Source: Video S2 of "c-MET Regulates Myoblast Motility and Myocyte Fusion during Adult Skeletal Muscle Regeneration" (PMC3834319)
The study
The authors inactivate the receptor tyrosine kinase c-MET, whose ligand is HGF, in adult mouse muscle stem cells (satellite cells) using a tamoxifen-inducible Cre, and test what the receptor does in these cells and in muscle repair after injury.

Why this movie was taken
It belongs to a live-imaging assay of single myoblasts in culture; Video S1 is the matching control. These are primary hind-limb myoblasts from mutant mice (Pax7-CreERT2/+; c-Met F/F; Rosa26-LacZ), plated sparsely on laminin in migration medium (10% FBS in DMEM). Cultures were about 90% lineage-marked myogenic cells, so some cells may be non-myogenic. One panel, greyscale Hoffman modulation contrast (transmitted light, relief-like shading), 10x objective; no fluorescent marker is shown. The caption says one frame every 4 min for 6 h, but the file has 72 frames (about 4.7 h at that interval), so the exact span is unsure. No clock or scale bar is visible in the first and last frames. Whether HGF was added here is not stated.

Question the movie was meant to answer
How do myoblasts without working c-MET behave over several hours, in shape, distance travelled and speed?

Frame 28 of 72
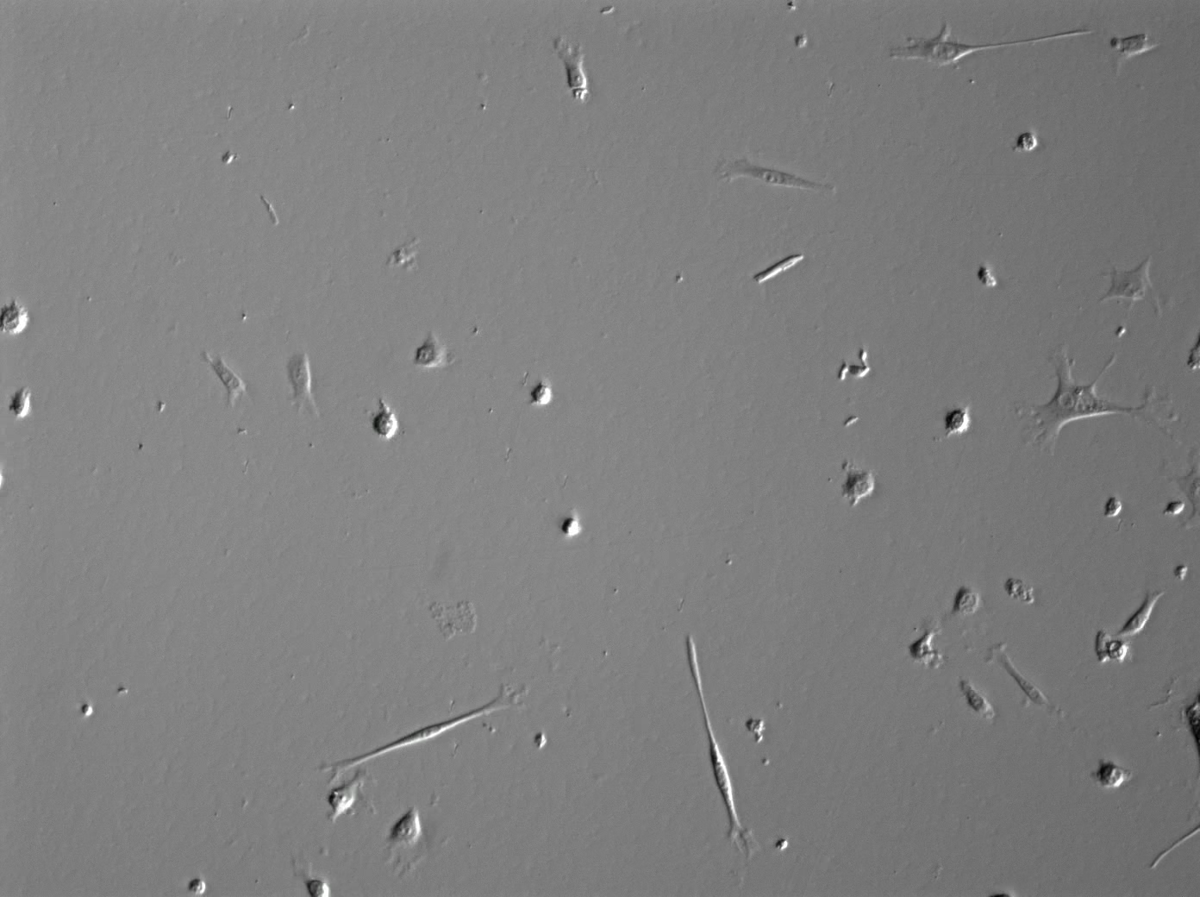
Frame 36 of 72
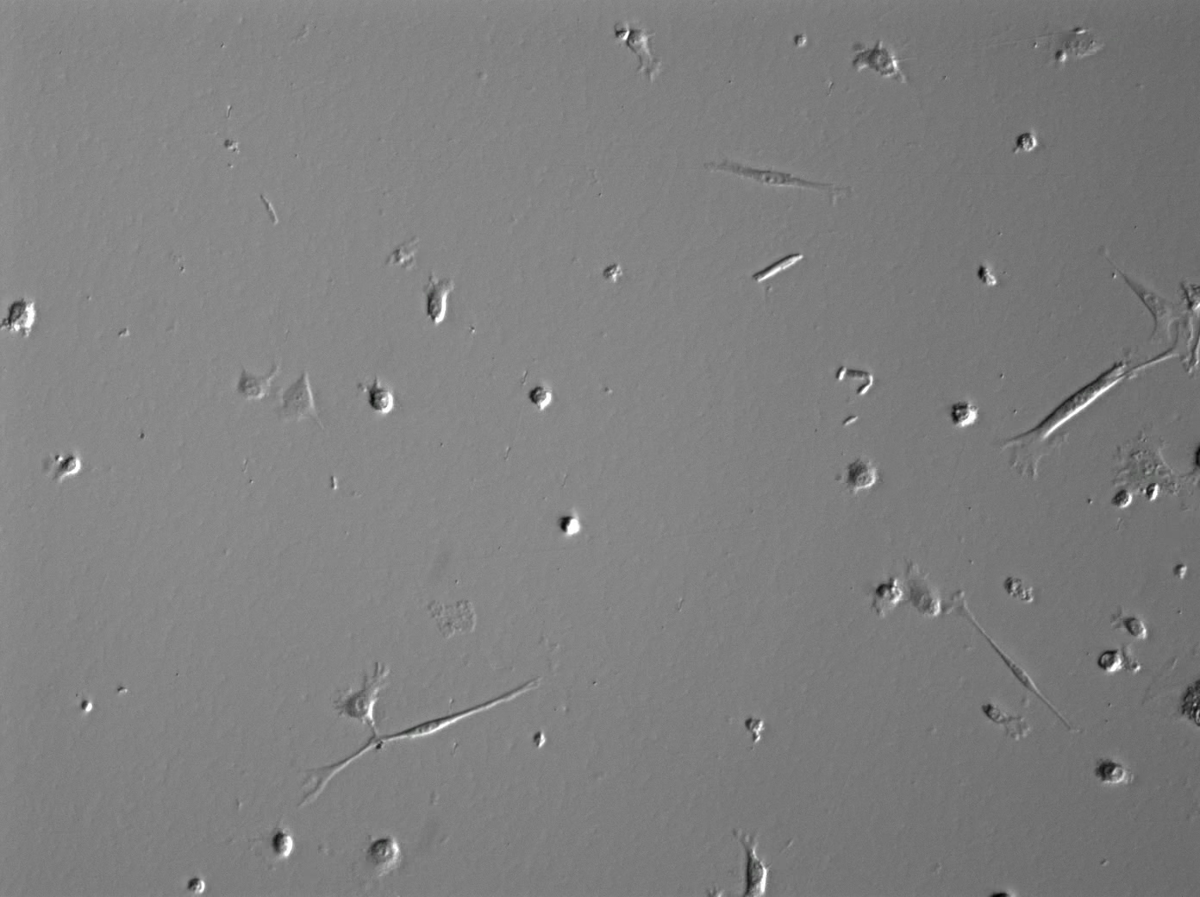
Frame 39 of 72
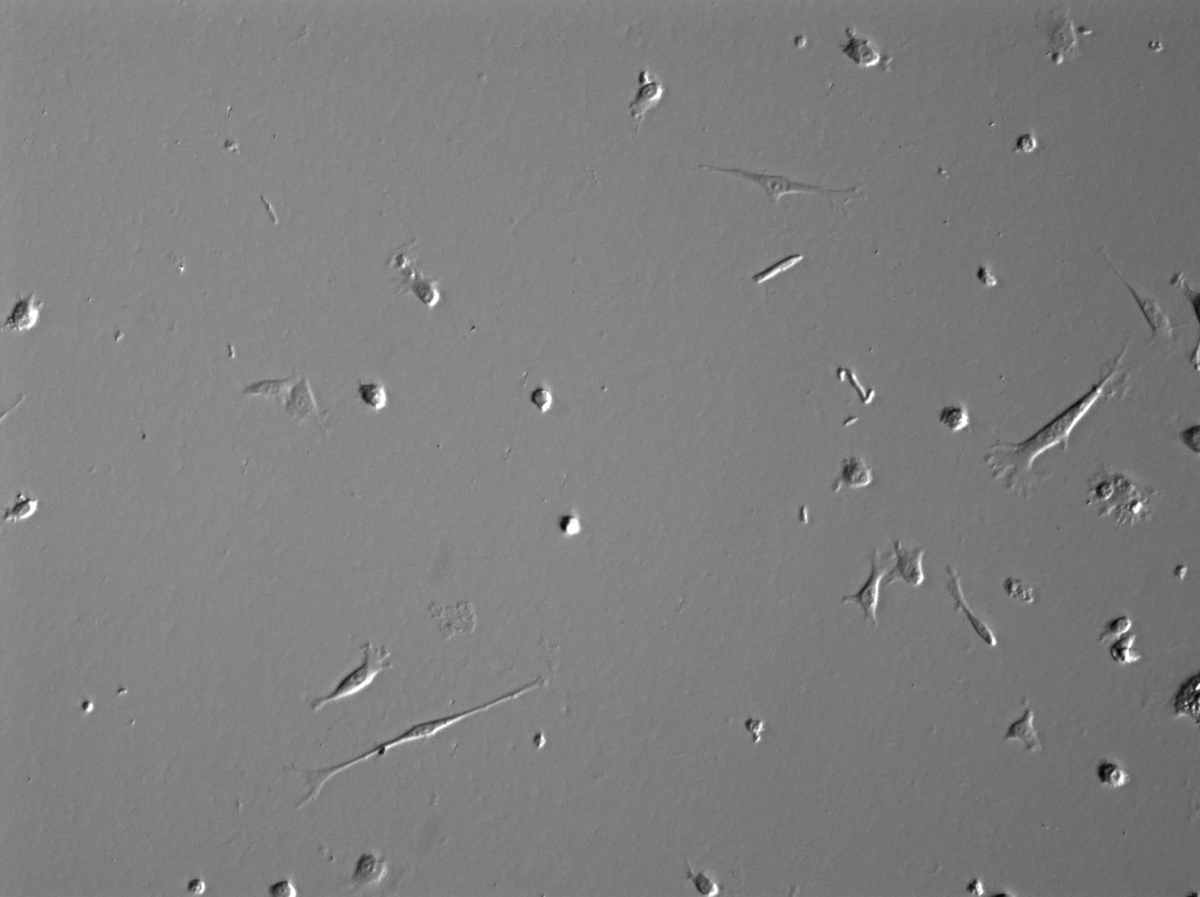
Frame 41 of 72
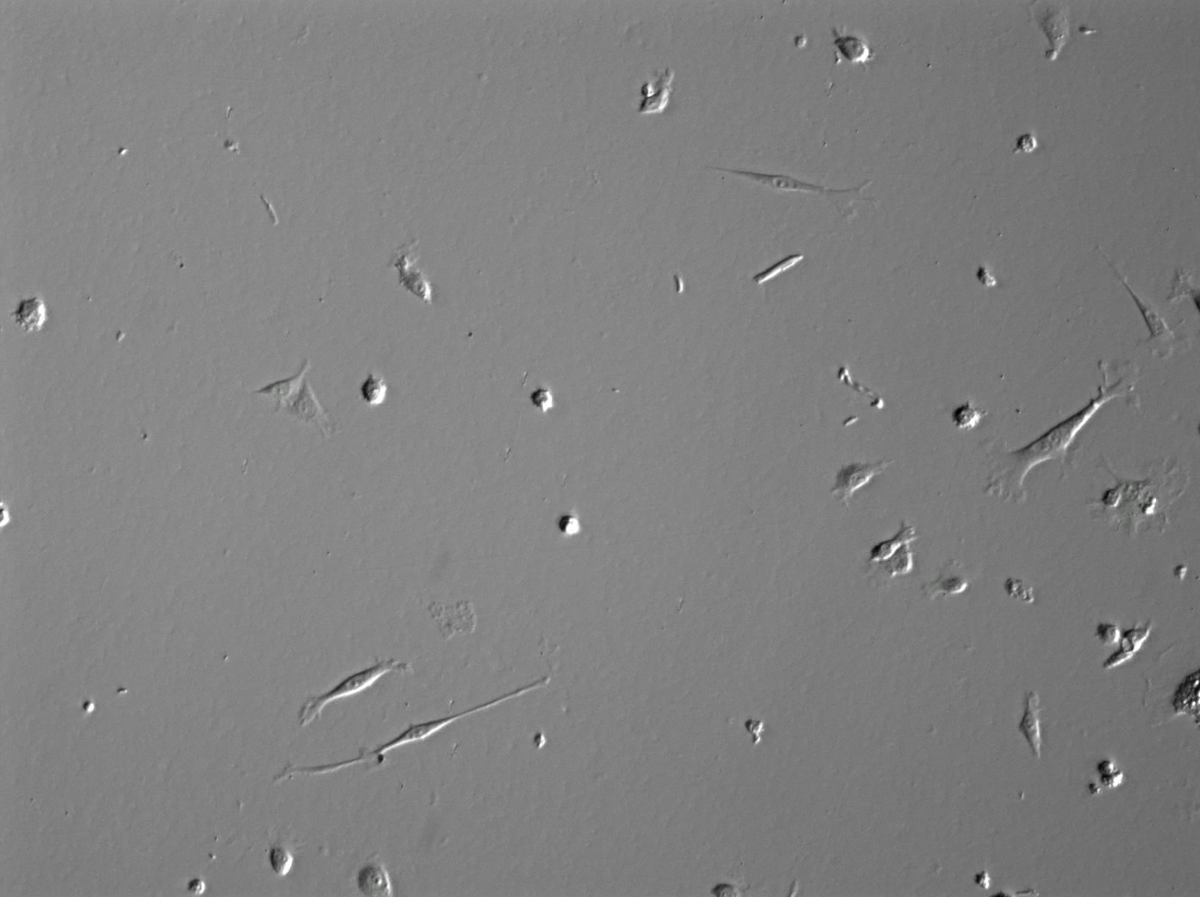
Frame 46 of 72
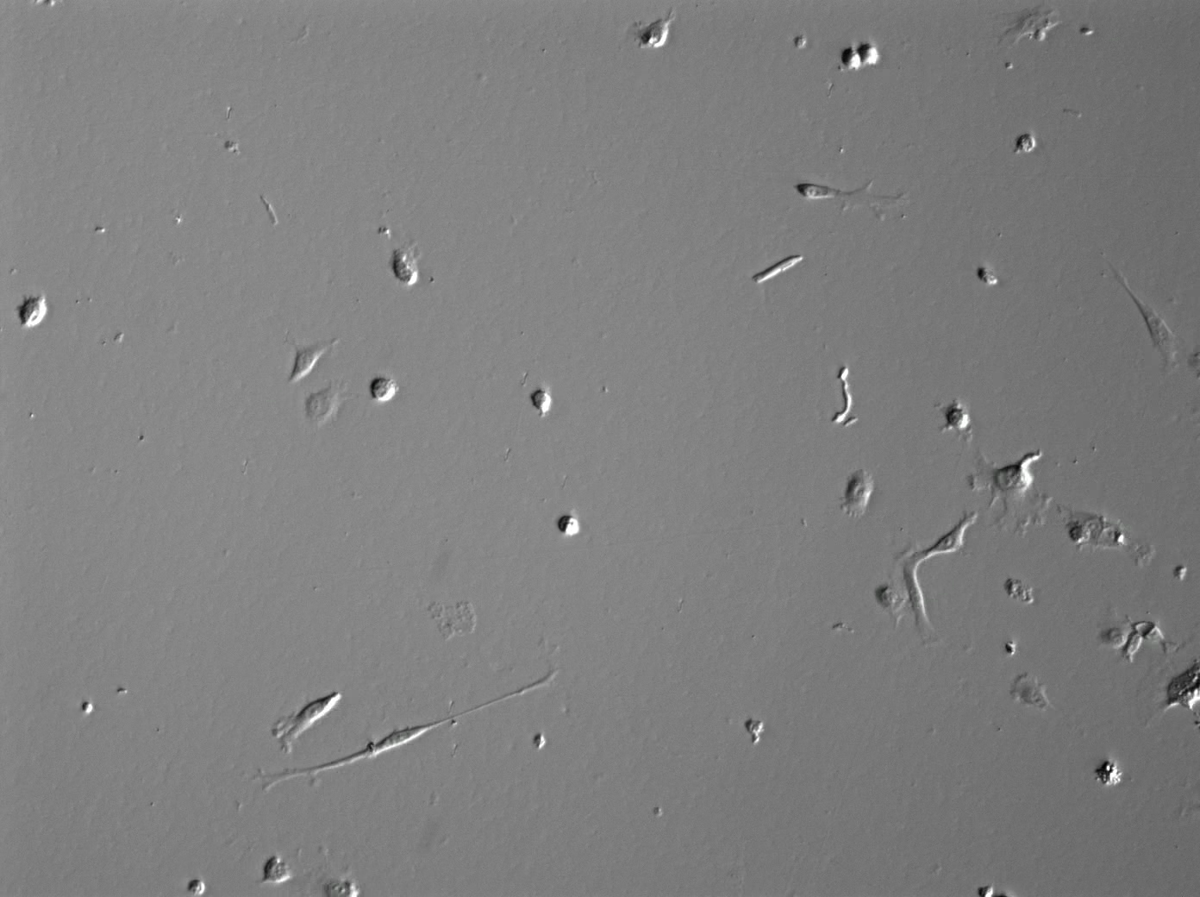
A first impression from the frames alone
The cell whose long tail breaks at about frame 35 is apparently the same cell that rounds up and divides. The notes treat the tail break (about frame 35) and the division (sphere by 42, two daughters at 46) as separate events. On the sheets, one body can be followed nearly in place from the break through the fringed state to the sphere and daughters. It creeps along with a taut tail until about frame 33, then stops travelling and becomes compact and spiky roughly seven frames before full rounding. In other cell types, adhesion complexes are known to be dismantled late in G2, before mitotic rounding. Inference: this tail may have failed because its adhesions or its cell were already changing for mitosis, so some 'rear release' events could be cell-cycle events rather than motility steps. A severed tip left behind would fit a thinned tether as well as adhesion weakening. One cell only.

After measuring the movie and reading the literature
Muscle cell's tail snaps, then the cell divides
One crawling mouse muscle precursor cell stretched its anchored tail until it snapped and divided about ten frames later, but a second cell in the same film lost its tail in the same way and had not divided twelve frames later.

What cannot be tested comes first: these films carry no cell-cycle or adhesion marker, and I did not count how often non-dividing cells lose tails. The cause of this break is therefore open.

What is seen, in one cell of one: a muscle precursor cell lacking c-MET crawls left with a long tail, loses it between frames 35 and 36, compacts, is a sphere by 42 and two daughters at 46. The first reader joined the two events correctly. The cell did not, however, stop at frame 33. It was fastest at 29-33 (11.5 px per frame), still moved 7.7 and 6.6 px per frame over 33-36 and 36-39, and halted at about 39.

The tail's tip stayed fixed while the body pulled away, so the tail about doubled in length. Its shaft faded steadily from before frame 24 to near noise at 32-33, while the tip kept its contrast. A fragment stayed behind, still detected at frame 56. Weakened adhesion at the tail should have let the tip slide or come free. A stretched tether giving way fits better, though a neighbour also reached the tip at 33-37.

A second cell, lower left, gives a useful contrast. Its shaft contrast fell from 90 at frame 36 to 12-15 at 53-59, then to background at 60, and a fragment stayed to frame 72. No cell there divided by 72. So of two tails seen to snap and leave a fragment, one cell divided and one did not. The second was watched only twelve frames, and another cell lay beside it. A control cell also drew in a long tail without dividing in view.

On the other side, three of four control divisions that could be followed back lost a rear process about 3, 7-8 and 8-10 frames before cleavage, and the present cell was fringed at 33, before its tail broke. Since any tailed cell must shed its tail to round up, some such order is expected.

The source paper's passages and Figures 4, 5, 6 and S2 do not report it. Loss of adhesion complexes in G2 before rounding is known (PMC6122981), and a protein that dismantles focal adhesions before mitosis has been studied in myoblasts (PMC6985657). This is one clear example of a known kind of sequence. Tension alone is the simpler account, and mitotic preparation remains possible.

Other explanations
1) Pre-mitotic change caused or hastened the break (~20%). For: 10-frame interval, fringing at 33, 3 of 4 control divisions, known loss of adhesion complexes in G2 (PMC6122981). Against: weakened tail adhesion predicts a sliding or freed tip, but the tip stayed; thinning began long before; speed was at its peak; the counter-case did not divide. A rise in contractility instead of adhesion loss is not excluded and not measured.
2) The neighbour cut or dislodged the tail (~13%). For: contact at 33-37. Against: the shaft at x 1000-1030 was already near noise at 33 and the tip stayed in place. In the counter-case too another cell lay beside the tailed cell at 54-59, so neighbour contact is not excluded in either.
3) The sphere is another cell, or a splice or drift artefact (<2%): checks.

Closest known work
Nearest, opened by passages: PMC6122981 (Jones 2018). Adhesion complex area falls in G2 and disassembly occurs several hours before mitosis, before retraction and rounding. What is left as new: one myoblast whose stretched tail snaps ~10 frames before cleavage while it still crawls.
PMC6985657 (opened by passages): DEPDC1B in myoblasts, described as accumulating in G2 and promoting focal adhesion dismantling before mitosis; same cell type, no tail timing in the passages read.
PMC4910015 (opened by passages): HeLa edge retraction at rounding guides the spindle; no migrating tail.
PMC3157006 (opened by passages): satellite-cell time-lapse, division time and axis; no tail loss in the passages read.
PMC9106588 (abstract only): focal adhesion disassembly at mitotic entry. PMC10165398 (abstract only): interphase cells also round after partial loss of adhesion.

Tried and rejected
Automatic sphere detection was swamped by debris and compact cells, so divisions were found by eye and the list may be incomplete. The thresholded tracker gave false jumps at 25-28; replaced by a check. My earlier draft placed the lower-left break at 58-59 and cited a crop that cut off the fragment; rechecked in checks: break at 59-60, fragment present to 72. Other divisions left out: main movie near (980,740), already a sphere in frame 1; control near (751,872), cut by the frame edge; control sphere at (263,782), not followed to cleavage. No base rate or significance test.

